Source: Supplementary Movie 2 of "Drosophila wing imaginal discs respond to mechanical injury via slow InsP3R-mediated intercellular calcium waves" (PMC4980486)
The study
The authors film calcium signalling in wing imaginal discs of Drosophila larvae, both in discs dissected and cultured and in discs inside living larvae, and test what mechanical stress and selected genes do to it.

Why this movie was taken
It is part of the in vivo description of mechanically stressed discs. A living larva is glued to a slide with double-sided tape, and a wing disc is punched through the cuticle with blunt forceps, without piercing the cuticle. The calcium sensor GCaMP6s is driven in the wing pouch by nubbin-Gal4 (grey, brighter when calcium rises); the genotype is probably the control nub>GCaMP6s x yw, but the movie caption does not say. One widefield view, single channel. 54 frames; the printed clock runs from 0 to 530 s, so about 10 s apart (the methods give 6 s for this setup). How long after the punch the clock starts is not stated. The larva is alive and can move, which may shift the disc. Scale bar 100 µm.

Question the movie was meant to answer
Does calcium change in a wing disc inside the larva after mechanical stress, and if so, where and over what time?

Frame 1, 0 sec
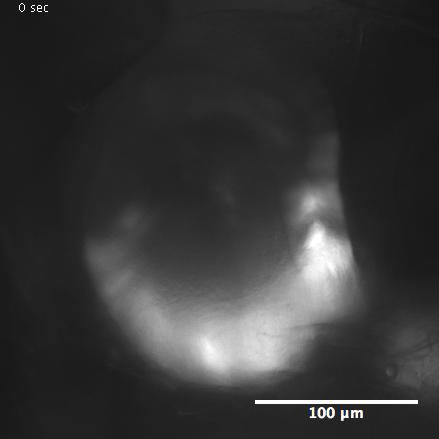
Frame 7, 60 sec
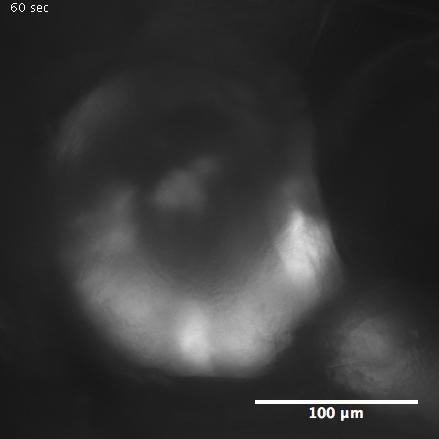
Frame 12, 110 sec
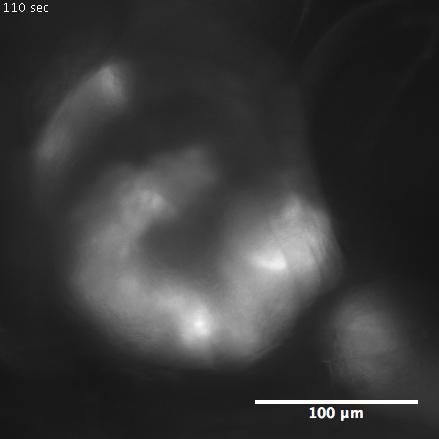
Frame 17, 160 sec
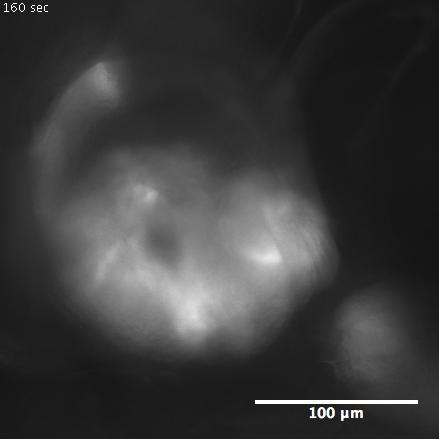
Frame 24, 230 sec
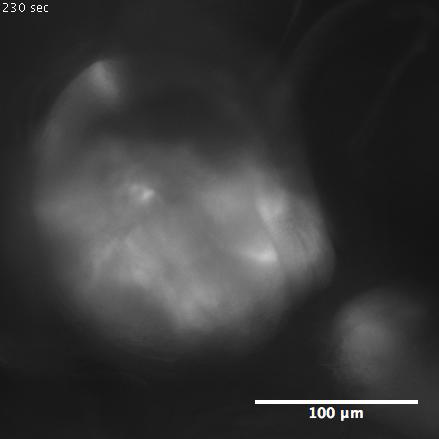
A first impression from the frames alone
A central focus grows as an island ahead of the marginal fronts. Frames: a barely visible spot at 0 s becomes a patch by 30 to 60 s, with dim cells between it and the crescent, and is bridged to the crescent's dimmer arm only at about 90 s. Inference: this could be a second initiation site under local compression, a signal arriving through an overlying or folded layer, or a few cells with a low threshold. A purely contiguous relay in one flat sheet would not produce an island.

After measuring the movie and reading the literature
Calcium wave starts at an isolated inner spot
After a fly larva's wing disc is punched, a calcium wave begins in one disc as a small separate spot inside the wing area before meeting the already bright rim; the authors already mark this spot as the wave's origin.

What cannot be tested comes first: one widefield movie of one disc gives no depth, no map of force and no gene test on this patch, so its cause is unknown.

A wing disc inside a living larva was punched, and the movie opens with a crescent of high calcium already lit along the pouch rim. The separate patch that the first reader saw is real. It is faint at frame 1 and is detected as an isolated region by frames 2 to 4 in nine of nine settings, though only at frame 8 with the strictest threshold. Its peak exceeds the brightest bridge to the crescent in eight of eight scored frames, by 13 to 38 grey levels against about 2 of noise. Its left front moves at about 0.54 µm/s, and it joins the dimmer left arm at 80 to 90 s.

The best reading is a separate starting site of the slow wave. On three of three lines from crescent to patch, calcium rises early at both ends and last in between, so the patch is not the tip of one visible front. The speed fits the paper's values. Separate foci occur in three of five other movies opened (Movies 1, 3 and 4) and in a squeezed control larva in Supplementary Fig. 2B. They are ordinary here. Not all of them grow: one in Movie 1 faded, and those under InsP3R knockdown stay local. A hidden path in another layer remains possible, since one neighbouring lobe rises twice.

The authors have seen it. Fig. 1d places an arrowhead on this patch and calls it the point where the wave originates. The nearest other paper opened, PMC5317010, reports waves starting in small, variable pouch sub-regions of cultured discs; PMC8601605 models initiator cells. The finding is in the source paper.

What is left is a qualification. The crescent also advances inward, although the paper outlines two bright parts that it says do not expand, and a separate arc lights at upper left. By nearest-region assignment the island accounts for 22-27% of newly active area and the crescent 40-51%. This is geometric, blurred by glow and from one disc; whether the crescent's advance is itself the slow wave is inference. The figure's time labels also look about three times shorter than the movie clock. A fast volume recording would decide between a true second site and a hidden path.

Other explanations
(1) Hidden continuous path through a fold or another layer, about 20%. For: widefield; the lobe at (230,172) rises, falls and rises again, so layers or events may overlap. Against: rise times are later between patch and crescent on 3 of 3 lines. A volume is needed; not excluded. (2) Drift or refocus, under 5%. Against: contrast grows over consecutive frames and tissue shifts little between frames 2 and 9. (3) Glow or display artefact, under 2%: separate peak in 8 of 8 scored frames. (4) A local burst overtaken by the crescent rather than a true wave origin: possible in part; bursts of up to about 50 cells occur with InsP3R knockdown, and the Movie 1 focus faded. Against: this one keeps enlarging until it merges.

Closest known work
PMC4980486 (opened, source): same disc, same patch, called the origin. PMC5317010 (opened at keyword passages): waves start in small pouch sub-regions, with separate notum and peripodium origins, and vary between discs; ex vivo, no punch. PMC8601605 (opened at keyword passages): modelled initiator cells among standby cells; no island beside a stress crescent. PMC5529297 and PMC6382932 could not be opened. Left as new: only that in this one disc the crescent also sends fronts inward, which qualifies the single-origin arrow.

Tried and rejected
Saddle measure at frames 1-2 (caught crescent glow). Automatic focus counts in Movies 1 and 3: scale-bar detection failed and hits were often a moving ring, so not used. The Movie 3 frame 96 ratio (24) was discarded: no brighter region joined above the background, so the saddle is meaningless. Local compression or low threshold as the trigger: no data. Searches for distal wound flares found no closer open paper.

